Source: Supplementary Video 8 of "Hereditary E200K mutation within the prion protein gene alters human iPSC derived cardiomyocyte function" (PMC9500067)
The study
The authors differentiate human induced pluripotent stem cells into cardiomyocyte cultures and ask whether the E200K mutation in the prion protein gene (PRNP) affects their function. They compare cells from an E200K carrier, control donors and a Down syndrome donor, and CRISPR-Cas9-edited lines with zero, one or two mutant (lysine) alleles at codon 200 on the same genetic background.

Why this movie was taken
It is part of the basic visual description of the cultures. From the file order it is most likely the 200 K/K line (both alleles mutant) made from the carrier donor's cells, last of the set E/E, E/K, K/K; the file caption does not confirm this. Single-panel brightfield video of living cells in a dish on an inverted microscope; no fluorescent marker, and no treatment is stated. Cultures were generally studied about 14 days after differentiation began, but the age here is not given. No clock or scale bar; frame interval unknown.

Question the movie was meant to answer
Does the culture show any spontaneous movement, and if so, where and with what timing?

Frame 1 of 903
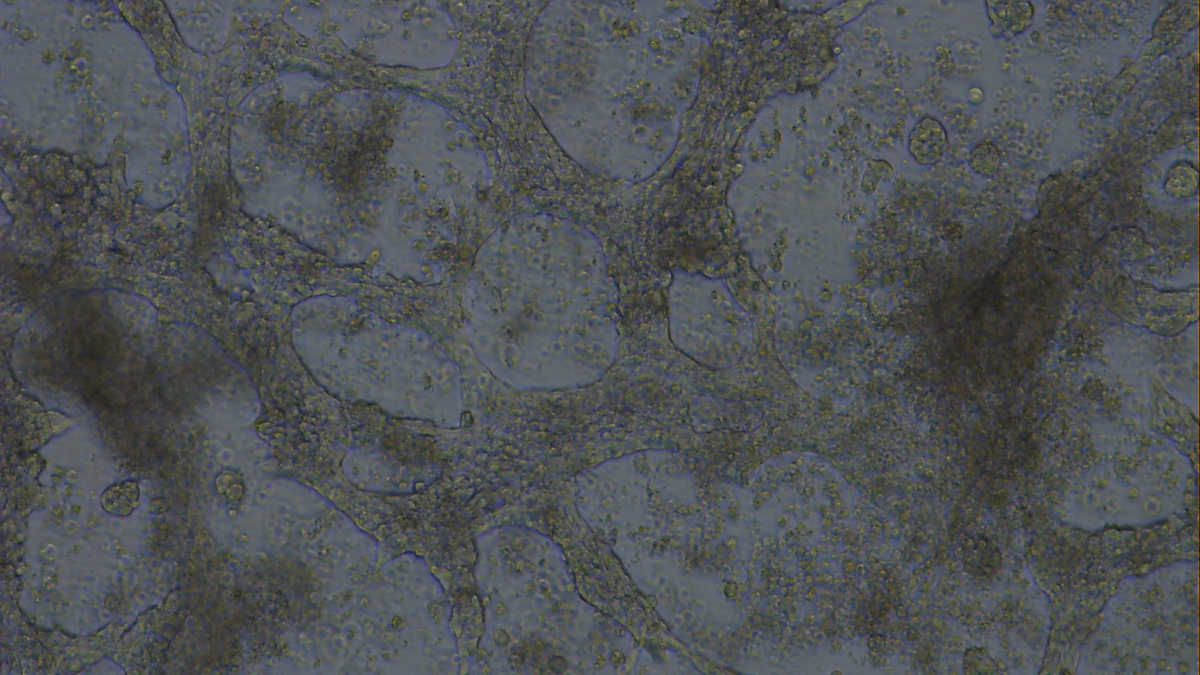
The iPSC-derived culture has organized itself into a branching network of thick, multicellular cords that adhere to the dish and enclose rounded, largely cell-free spaces. The smooth, inward-curving cord borders suggest that the cells pull on one another and on their anchorage, so the sheet has probably drawn together into strands. Loose rounded cells and debris lie in the gaps. The dark, blurred masses that cross both cords and gaps sit out of focus, probably as clumps of shed or dead cells above the layer, though thicker living tissue is possible.

In iPSC-derived cardiomyocytes generally, immature cells depolarize spontaneously; calcium entry triggers further release from the sarcoplasmic reticulum, myosin pulls on actin, and calcium reuptake allows relaxation. Gap junctions pass the excitation from cell to cell, so a connected cord can beat as a unit, while non-myocytes or breaks may limit spread. The prion protein is a membrane-anchored surface glycoprotein, and the study asks whether E200K, probably on both alleles here, alters this function.

The network is physically continuous across much of the field, so a route for mechanical or electrical coupling may exist. One brightfield frame cannot identify the cardiomyocytes or tell contraction from rest; repeated, reversible displacement of the cords would reveal beating.

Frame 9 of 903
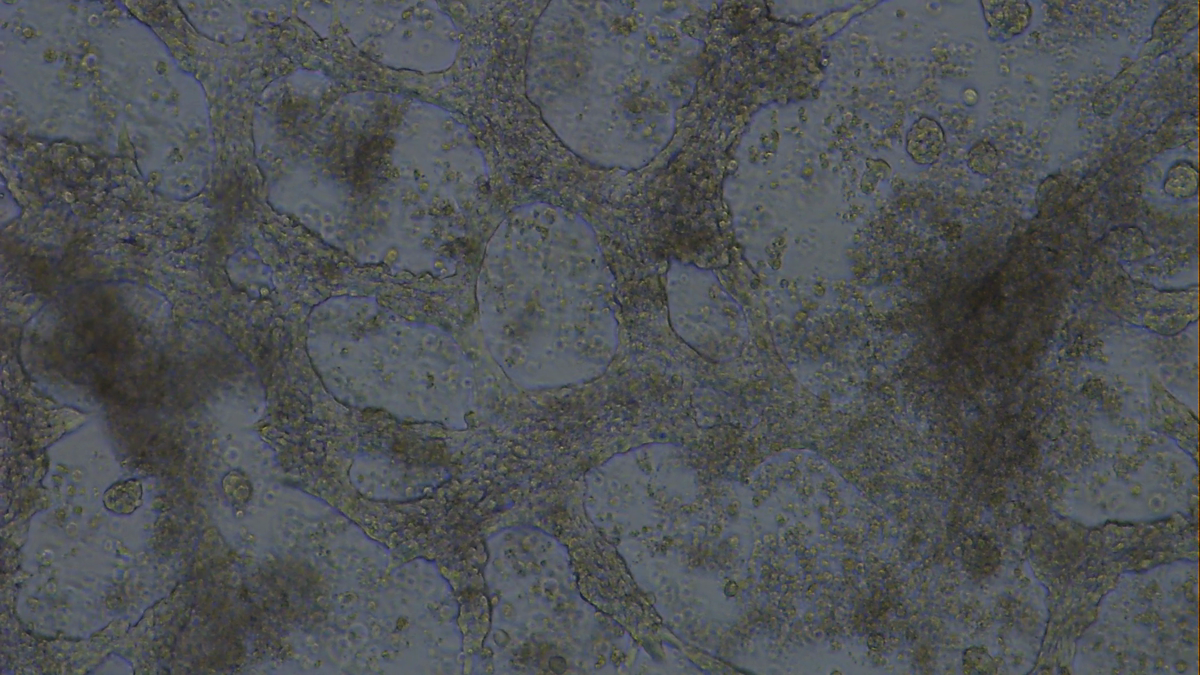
The cords on the left side of the network are contracting, or being pulled by contracting neighbours. They shift toward the middle of the network, and the rounded space near the centre narrows and lengthens as its left border is drawn inward and its upper border is drawn away. Most of the left cords' displacement has occurred by about midway; they then slow and reach their inward limit around frames 8–9.

The middle of the far side hardly moves, and dark debris on the dish in the adjacent gap barely follows, so stage drift cannot explain the motion. The far side is not wholly quiet, however: the forked cord at its lower corner shifts by a third to a half as much as the left cords. Cardiomyocytes somewhere in these cords are probably shortening by calcium-triggered actin–myosin pull, with adhesions carrying the load to neighbouring cells; which cells generate force and which are passively dragged cannot be told here. The blurred mass on the left moves together with the cords, so it is probably attached to them rather than floating loose, though whether it contracts is unknown. Relaxation and repetition are still needed to establish rhythmic beating.

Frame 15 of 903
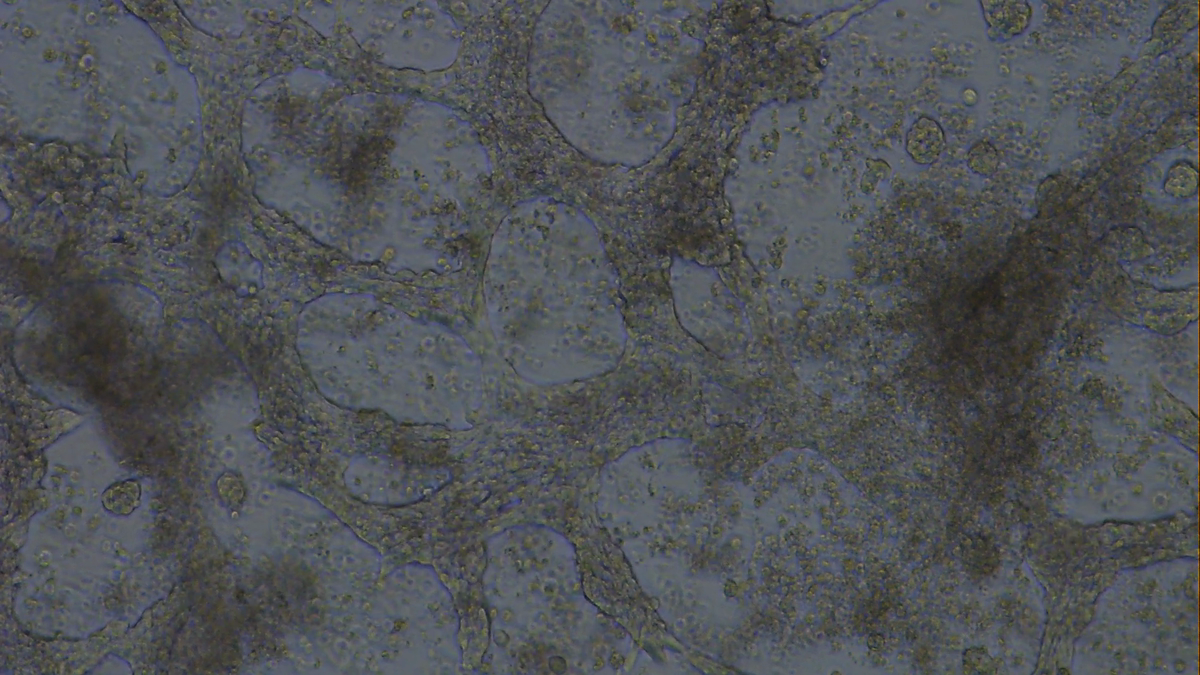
The left cords are now moving back after their inward pull: they swing away from the middle of the network. The return starts slowly, gathers pace and shows little slowing by the end of this interval. The central cords edge the opposite way, so the oval space between them and the left cords widens. This opposing motion suggests that the tissue between them is lengthening, and with the middle of the far side still, it rules out stage drift.

Probably calcium is being pumped back into the sarcoplasmic reticulum and extruded from the cardiomyocytes, so cross-bridges release and stretched cells, matrix and adhesions recoil. Active pulling from tissue beyond the left edge could contribute. The reversal favours a contractile twitch over slow remodelling, but one cycle does not show rhythm. The central space's left border keeps moving inward until about frame 14, so the centre reaches its limit about six frames after the left cords, either because excitation arrives later or because it is dragged late.

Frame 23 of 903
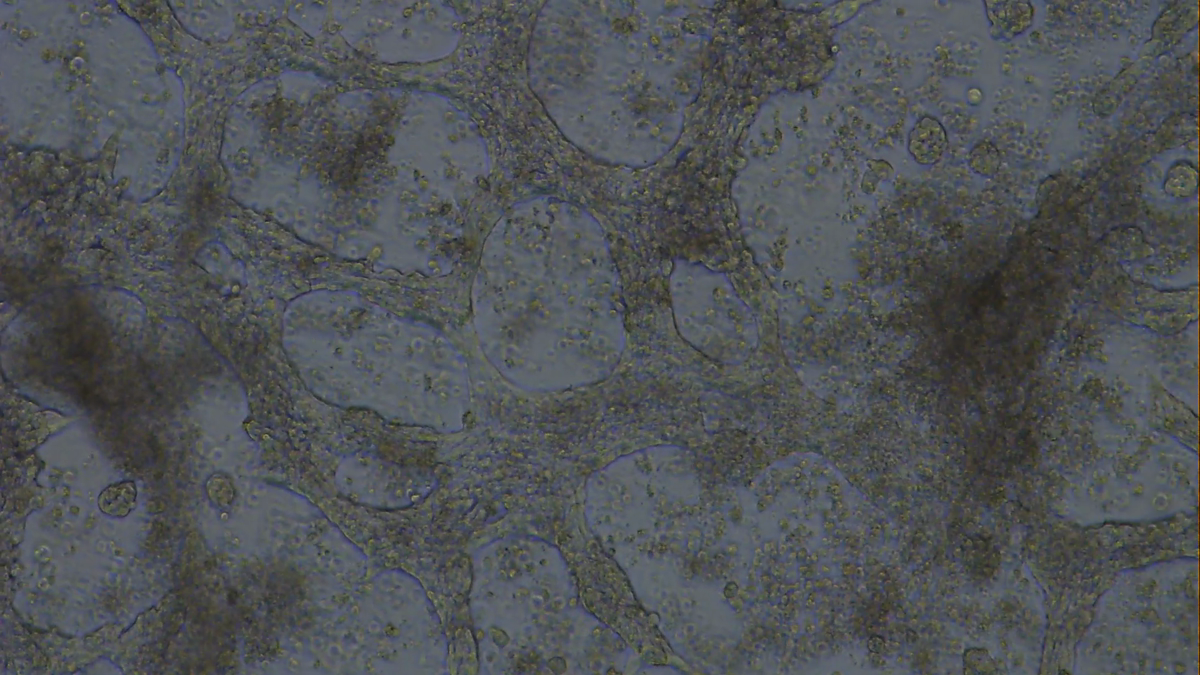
The left cords keep swinging outward and speed up, moving about twice as fast near the end of this interval as at its start, and the motion now reaches the middle of the network. The left border of the central space has reversed and moves outward, while tissue on its far side shifts slightly the opposite way, so the space broadens. The centre follows after the left cords had begun to return. Probably central myocytes are relaxing later, or the left cords are simply stretching this tissue. A passive recoil would be expected to slow as tension falls, so the acceleration makes an active pull from beyond the left edge more plausible, though displacement alone cannot prove it.

Dark debris inside the adjoining oval space barely moves, and the far side, including the forked cord at its lower corner, remains nearly still here. The blurred mass on the left again travels with the cords, which supports attachment. No second inward pull has appeared, so rhythm remains unproven.

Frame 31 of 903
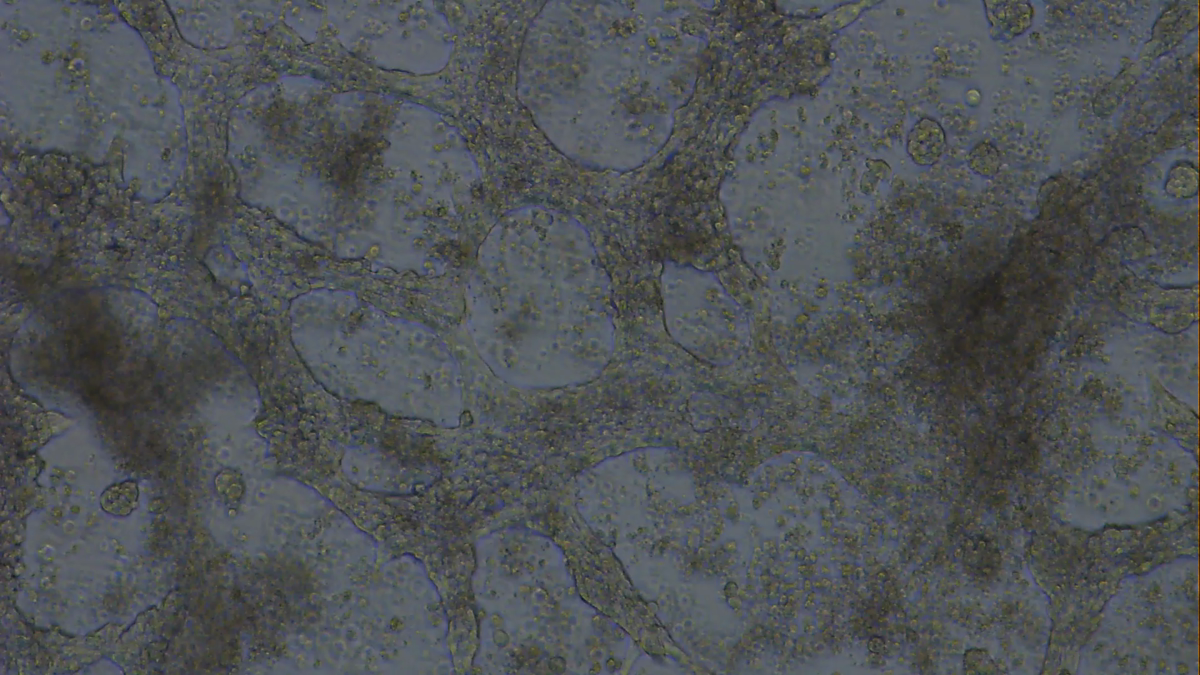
A second beat is under way: the left cords stop near frame 24 and are drawn back toward the middle, fastest just past midway, while the central cords are still finishing their leftward swing and turn only near frame 28. Left and central tissue therefore converge for a few frames: the oval space between them narrows, the small space among the left cords closes to a slit, and the upper central cord comes down and flattens the central space. The centre turns some five frames after the left cords, as it did at the inward limit. Excitation may reach it later through gap junctions, or slack tissue may be pulled late; displacement cannot tell which.

The far side is active too. The forked cord at its lower corner jumps about a fifth as far as the left cords travel, within a few frames around frame 24, and tissue at the far edge begins to shift about seven frames later, while the blurred mass between them and the centre stays still. Cardiomyocytes there are probably contracting as well.

Repetition of pull and return now strongly supports spontaneous cardiomyocyte beating, probably driven by a fresh calcium release. Two beats give only one interval, so regularity is still untested. The blurred left mass again travels with the cords, supporting attachment.

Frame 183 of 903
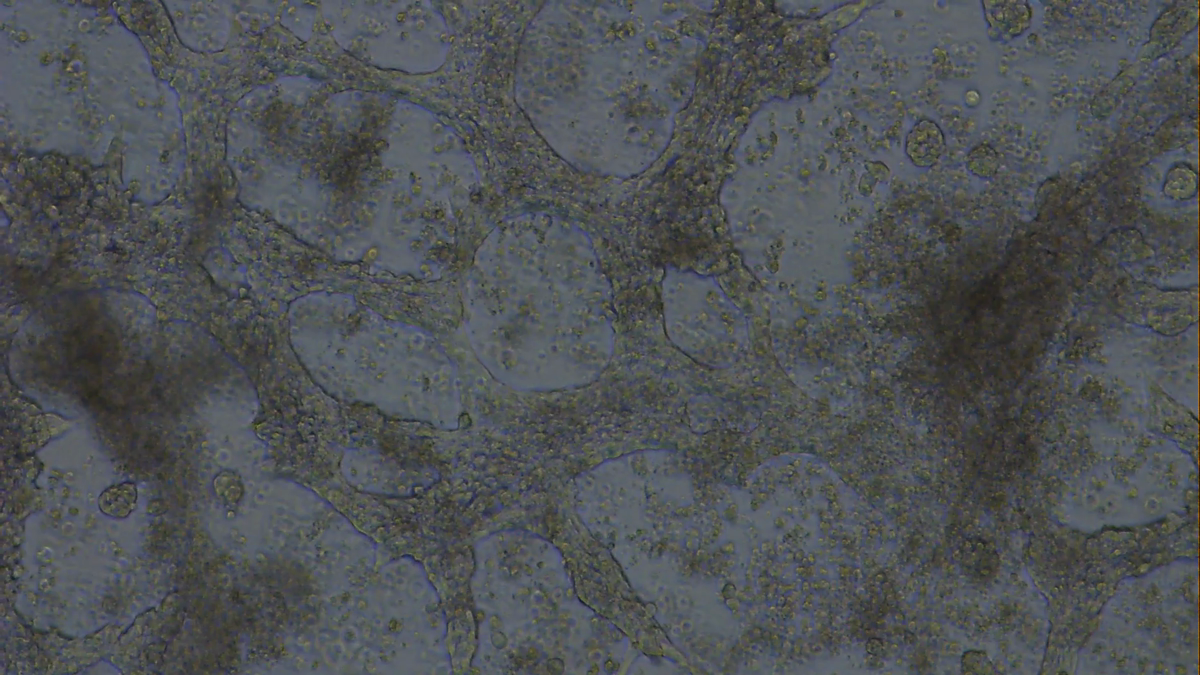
The cardiomyocyte network is still beating with much the same pattern, so the contractions I first saw belong to a sustained spontaneous rhythm. In the latest beat the left cords are pulled inward, fastest just before their limit near frame 160, swing out until about frame 175, and by frame 183 are about halfway back in. The outward swing takes about as long as the inward one, and the small space among the cords stays open through most of it, narrowing to a slanted slit only at its end.

This beat takes about 31 frames, and its peak is the fifth after the first, with every beat between present and evenly spaced. Immature myocytes probably depolarize spontaneously, releasing calcium each time.

The far side follows a different clock. The forked cord at its lower corner contracts near frames 62, 100, 138 and 176, every 38 frames, and tissue at the far edge shifts a few frames after the second and fourth of these. The left cords' beats do not set this timing, so excitation from the left probably does not reach that corner; a second pacemaker there, cut off by breaks or non-myocytes, would explain it. The cords keep their layout and anchorage, showing no obvious remodelling.

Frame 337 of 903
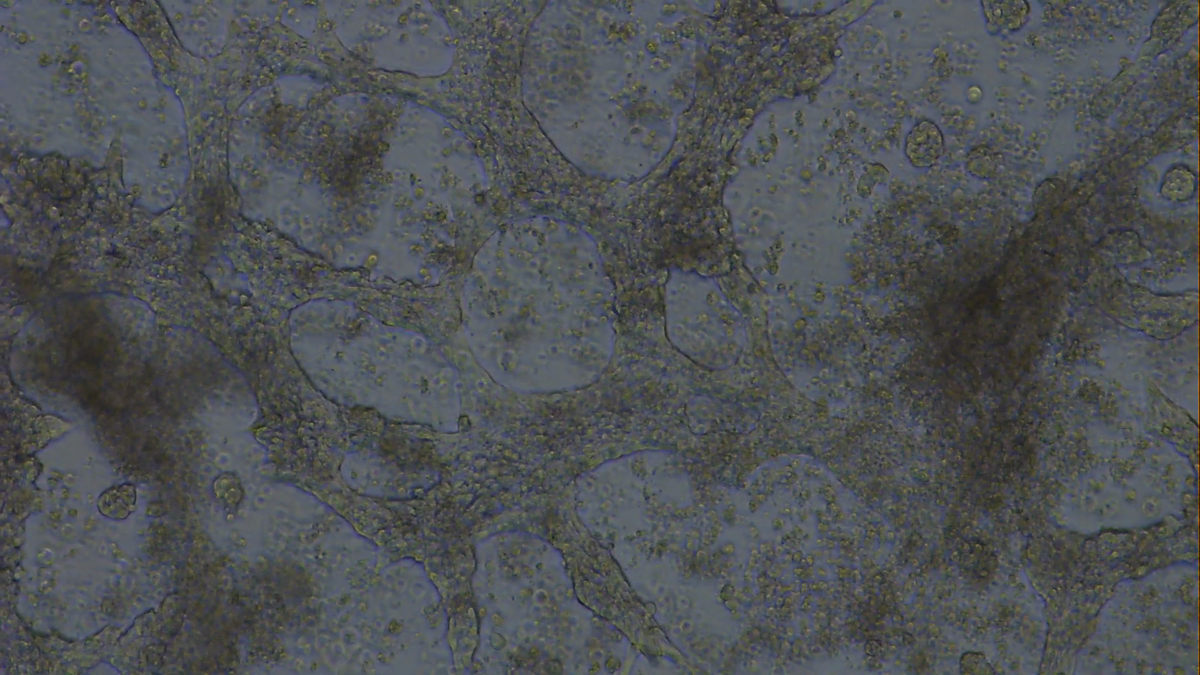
The left and central cardiomyocytes keep up their rhythm with little sign of tiring or remodelling. One beat still takes about 31 frames, and the inward peak near frame 314 is the fifth after the one near frame 160, as a steady pacemaker would predict. Cords and anchorage are unchanged, and the central space narrows at its top and reopens within this beat.

Different regions turn at different times. The left cords pull in fast, then swing out by about frame 328, yet the small space among them is still rounded shortly before that and slants into a slit only around frames 329–333, when the central space also widens. Excitation probably arrives later in the middle, or stiffness and load delay its relaxation. The left cords' slow inward return before the next fast pull may be passive re-equilibration.

The forked cord at the far lower corner also keeps its own steady beat, near frames 215, 252, 291 and 328, still every 38 frames. It therefore falls at a different point of each left-cord cycle, which is what two unconnected pacemakers would do. Tissue at the far edge again moves after only some of these beats, as if conduction toward it fails on the others.

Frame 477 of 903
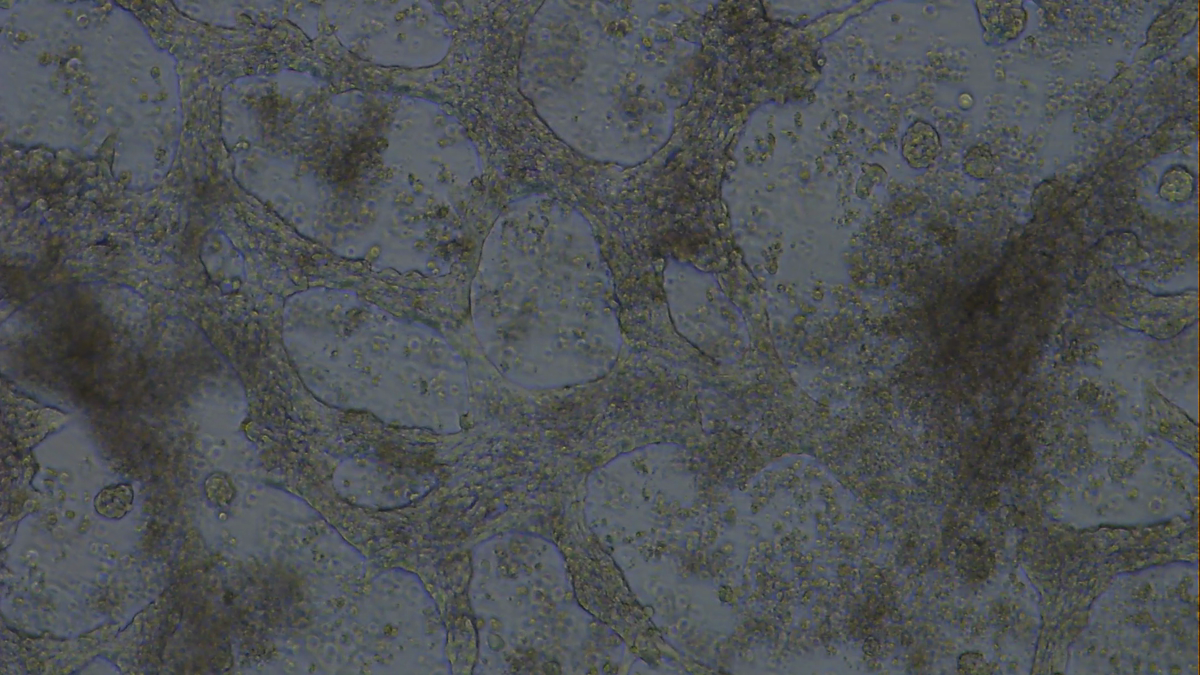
The left and central cardiomyocytes are still beating steadily, with no visible fatigue or remodelling. Cord layout and anchorage match the earlier recording once beat phase is allowed for. The left cords reach their inward peak near frame 467, five beats and about 153 frames after the peak near 314, so the period holds near 31 frames, which fits one stable pacemaking source for this part of the network.

The same regional sequence recurs. The left cords creep inward, pull fast around frames 462–466, then swing out, while the central space's left border is still advancing and peaks near frame 473. At frame 477 the small space among the left cords remains rounded although they are well into their outward swing. A repeatable lag of about six frames favours a fixed conduction path or fixed stiffness over chance firing. Only calcium or voltage imaging would separate delayed excitation from passive drag.

The far lower corner runs separately: its forked cord contracts near frames 368, 405 and 442, then lies at rest through frame 477. The stable pacemaker on the left is thus not driving the whole culture.

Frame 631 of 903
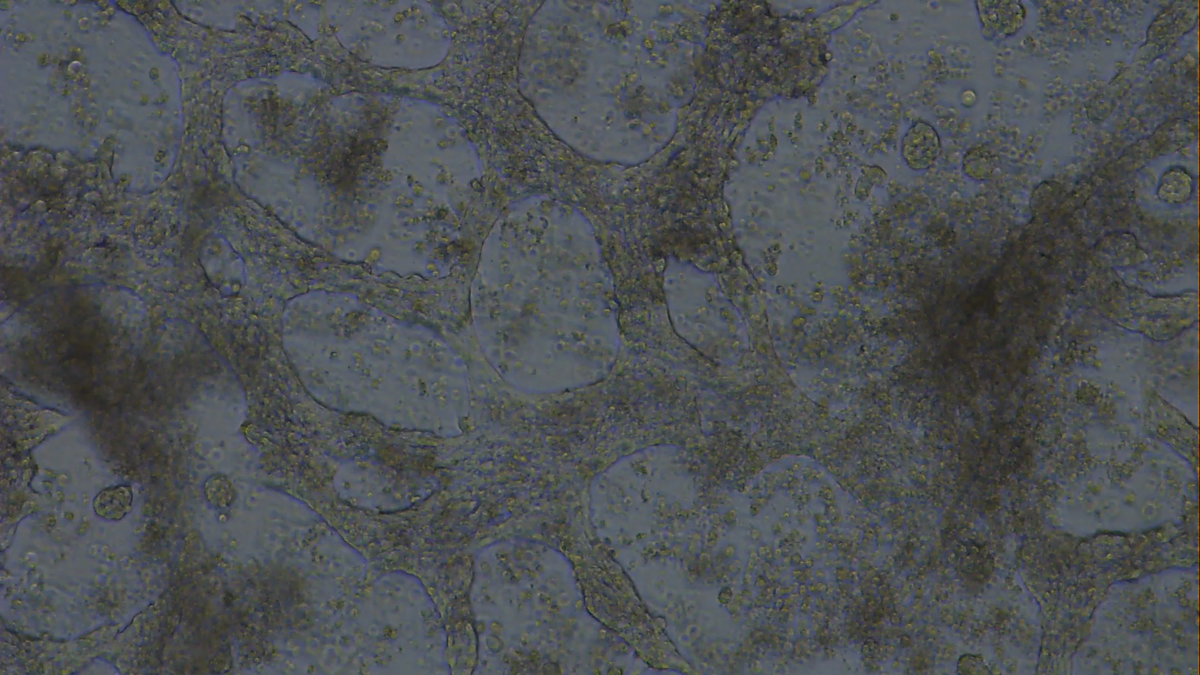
The left and central cardiomyocytes keep their spontaneous rhythm, with cord layout and anchorage unchanged, so there is no sign of fatigue or remodelling there. The left cords reach their inward limit near frame 620, five beats and about 153 frames after the last sampled peak, so the period is still about 31 frames. This fits a stable pacemaking source.

The forked cord at the far lower corner has become irregular. It lies at rest until about frame 495, 53 frames after its previous contraction, waits 56 frames for the next, near 551, and then contracts near 589 and 629 at about its old spacing. Its own pacemaker probably fires late or fails to capture the tissue on some cycles, while the left cords, unaffected, lose no beat. Two independent sources explain this better than one source with a delay.

In the latest left-cord beat the cords move inward over about 15 frames from frame 605 and swing out at least as quickly. The small space among them is squeezed near frame 609, just after their outermost position, and reopens as they approach the inward limit. Myocytes around it or beyond the left edge may therefore shorten during the outward stroke, making the outward movement partly active. Motion alone cannot assign contraction to one direction.

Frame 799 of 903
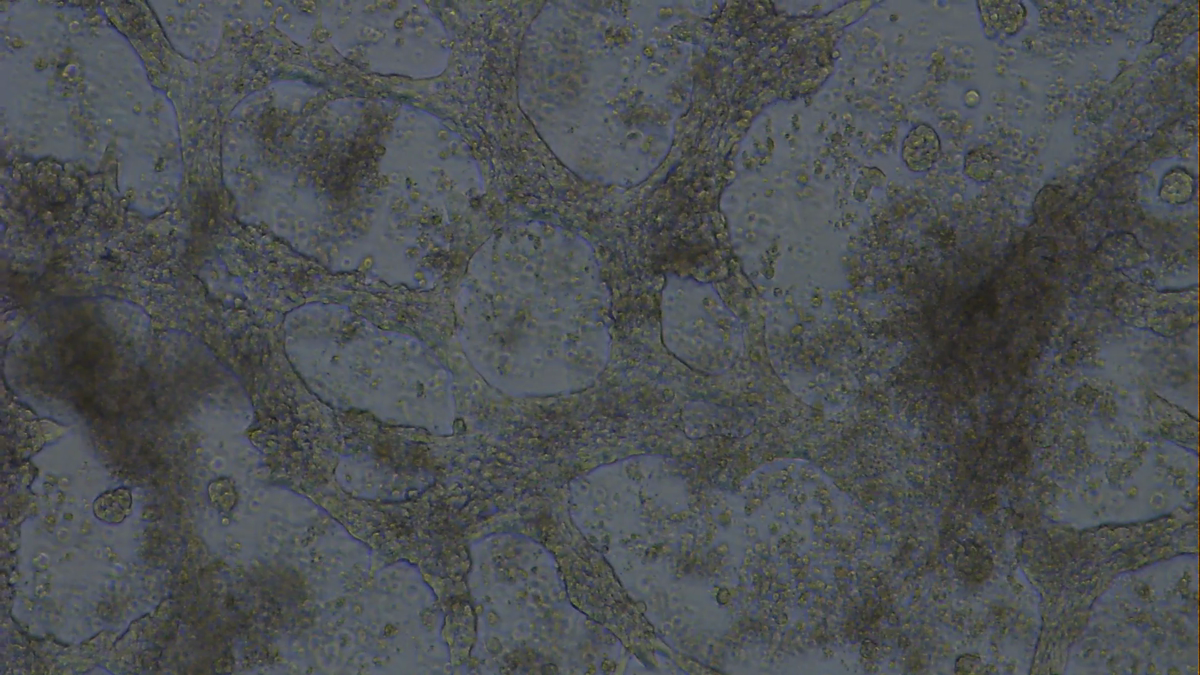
The left and central cardiomyocytes keep their steady spontaneous beat, with no visible fatigue, detachment or remodelling. The left cords and the spaces around them at frame 784 closely match frame 631, so cord layout and anchorage are preserved once phase is matched. The inward peak near frame 776 is five beats, about 155 frames, after the one near 620, so the period remains near 31 frames.

The left cords swing outward within about 14–15 frames, little or no faster than they return. The small space among them stays open through most of that outward stroke and narrows only around frame 791. This weakens my suggestion that shortening around this space drives the outward stroke. From then to frame 799 the left and central cords converge, the oval space between them narrows, and the upper central cord descends, flattening the central space. Probably myocytes here are contracting together at this phase, though passive loading could contribute.

The far lower corner remains on its own, uneven clock: its forked cord contracts near frames 672, 711 and 768, with gaps of 43, 39 and 57 frames, and tissue at the far edge moves shortly after the first and last of these. This single line cannot show whether E200K affects rhythm.

